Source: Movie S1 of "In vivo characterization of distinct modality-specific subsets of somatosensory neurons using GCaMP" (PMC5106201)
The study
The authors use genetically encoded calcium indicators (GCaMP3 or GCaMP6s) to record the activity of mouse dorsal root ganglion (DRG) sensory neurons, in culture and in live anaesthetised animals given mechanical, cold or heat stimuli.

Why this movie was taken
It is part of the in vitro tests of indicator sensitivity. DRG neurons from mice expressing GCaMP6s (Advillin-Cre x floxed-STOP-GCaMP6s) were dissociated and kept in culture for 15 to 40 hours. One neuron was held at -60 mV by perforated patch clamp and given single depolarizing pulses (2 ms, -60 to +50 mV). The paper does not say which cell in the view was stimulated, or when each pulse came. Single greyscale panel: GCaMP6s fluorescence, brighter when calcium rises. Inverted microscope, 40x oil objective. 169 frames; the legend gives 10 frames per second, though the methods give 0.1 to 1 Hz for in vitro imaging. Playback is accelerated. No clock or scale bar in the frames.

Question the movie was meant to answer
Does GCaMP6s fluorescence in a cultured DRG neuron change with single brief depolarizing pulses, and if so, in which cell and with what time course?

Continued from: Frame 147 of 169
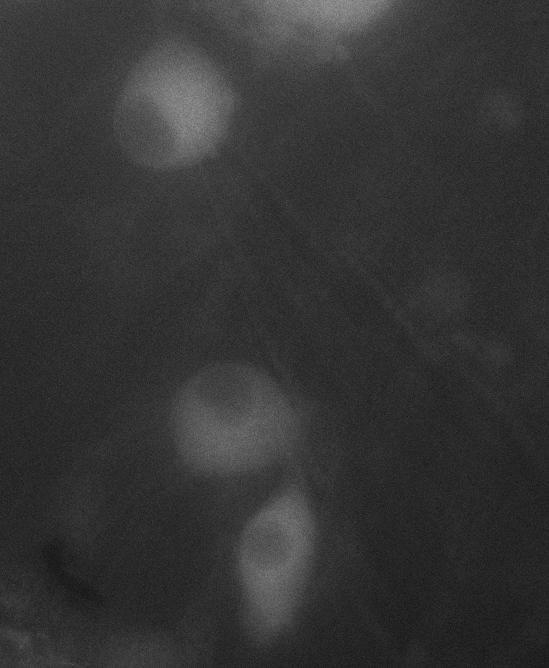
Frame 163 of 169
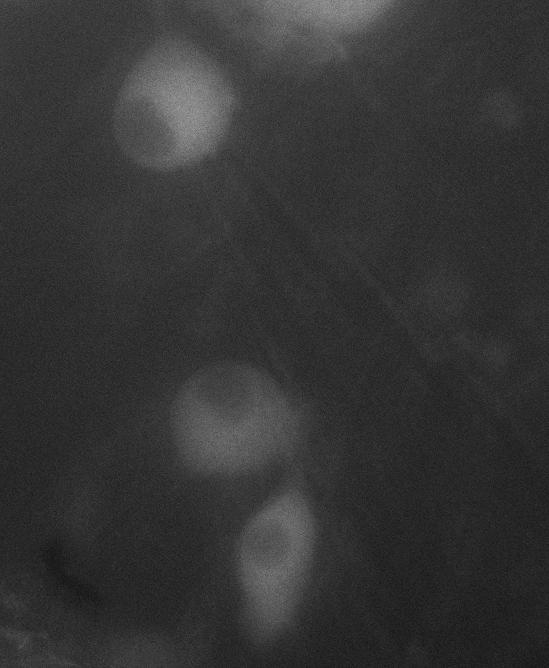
The neuron beside the large, out-of-focus cell starts a fourth calcium transient at the end of this interval. Its GCaMP6s signal stays flat at its resting level through frame 162, then jumps by about 13% of its background-subtracted level in the single step to frame 163. The nuclear region and the neurite at the upper pole rise in the same frame. The second round neuron, the spindle-shaped one and the blurred large cell do not.

This onset follows the third by about 49 frames, so the four responses are 46 to 49 frames apart, close to 5 s at 10 frames per second. Regular repetition in one cell is what timed depolarizing pulses should give, each opening voltage-gated calcium channels briefly and admitting a load that is cleared before the next. A periodic video refresh would not pick out one soma and its neurite, so this neuron is very probably the clamped cell.

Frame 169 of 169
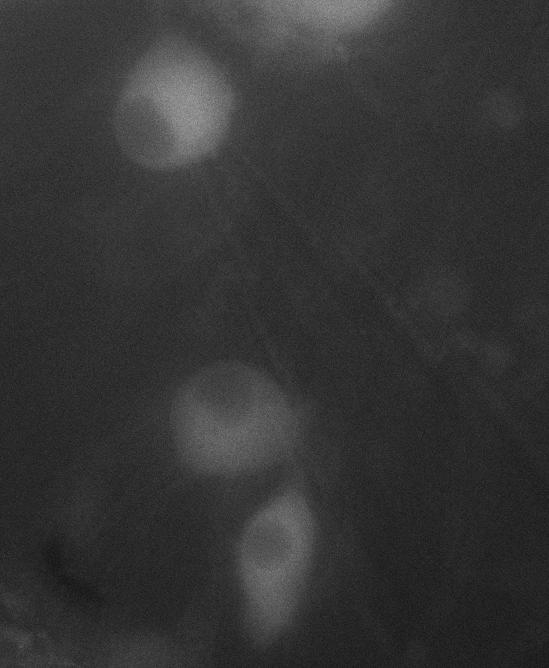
The neuron beside the large, out-of-focus cell brings its fourth calcium transient to its peak as the recording ends. Its GCaMP6s signal climbs from frame 163 to frame 167, reaching about 19% above its resting level after background subtraction, and has only just begun to ease by frame 169. The neurite at its upper pole peaks earlier and is already fading. The second round neuron, the spindle-shaped one and the blurred large cell stay level.

The lack of a clear decline is expected, because the movie stops six frames after the jump and the earlier responses needed about 20 frames to fall to roughly a third. The height matches the earlier three, so the cell still admits and reports a similar load at the fourth response. The frames show a repeatable, fast-rising and slowly decaying response in one soma; what they cannot show is the pulse itself, so its exact timing relative to each rise remains unknown.

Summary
Cultured DRG neurons keep resting calcium low by balancing leak with pumps, exchangers and store uptake. A 2 ms depolarization should briefly open voltage-gated channels; GCaMP6s then brightens as calcium binds and dims slowly as calcium is cleared and released.

Across 169 frames (about 17 s at 10 frames per second), the neuron beside the large, out-of-focus cell gives four calcium transients, starting near frames 21, 67, 114 and 163. Each lifts its signal by about 16 to 20% after background subtraction within three to five frames, then decays with a time constant of about 20 frames; the movie ends before the fourth decays. A neurite at the soma's upper pole responds with it and fades sooner. The second round neuron, the spindle-shaped neuron and the blurred large cell show none of these transients, and they do not shift or change sharpness with them. Separately, all the cells brighten together at frame 41 and faintly at frame 58, fading within a few frames without a change in background; this is probably a change in the indicator, such as recovery during a pause in excitation, rather than evoked entry. Slow dimming of some 5 to 10% in the in-focus cells over the movie probably includes bleaching.

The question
Yes: GCaMP6s fluorescence changes in one cell, the neuron beside the large, out-of-focus cell, and this is very probably the clamped one. Its four similar responses are 46 to 49 frames apart, about 5 s at 10 frames per second, as expected of timed single pulses. At that rate the rise takes about 0.3 to 0.5 s and the decay constant is about 2 s. Other work on sensory neurons gives a rise of about 0.2 s and a decay constant of about 0.7 s for single action potentials in vivo (PMC5898788), and about 2.6 s for decay after longer stimulation ex vivo (PMC6709205), so 10 frames per second is more plausible than 1 Hz or slower.

The pulses and pipette are not visible, so the link to single pulses is inferred from the regular, private responses and the legend. Pulse times would be needed for the delay from pulse to rise, and channel blockers to show which channels carry the calcium.

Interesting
1. The two round neurons have nuclei displaced to one side (frames 1 to 169), while the spindle-shaped neuron's is more enclosed by cytoplasm. In axotomized spinal motor neurons the nucleus moves off-centre (PMC1079867); dissociation cuts axons, so this may be a similar injury response. Confidence is high for position, low for cause. ATF3 staining and comparison with intact ganglia would test it.

2. The nuclear region of the responding neuron brightens in the same frames as its cytoplasm at all four transients, though it stays at about a third of the cytoplasm's brightness. Calcium may reach the nucleus quickly and be read by a little indicator there, or cytoplasm above and below may account for it. Confidence is high for the change, low for the cause. Confocal sections with a nuclear dye, or a nuclear-targeted indicator, would separate these.

3. The strand at the upper pole of the responding neuron brightens with each transient, peaks no later than the soma and decays with a time constant of about 8 to 12 frames against about 20 in the soma. It is therefore probably a neurite of this cell, where a high ratio of membrane to volume speeds clearance, and it makes the soma look more tapered during responses. Confidence is moderate. A membrane dye and faster imaging along the process would test it.

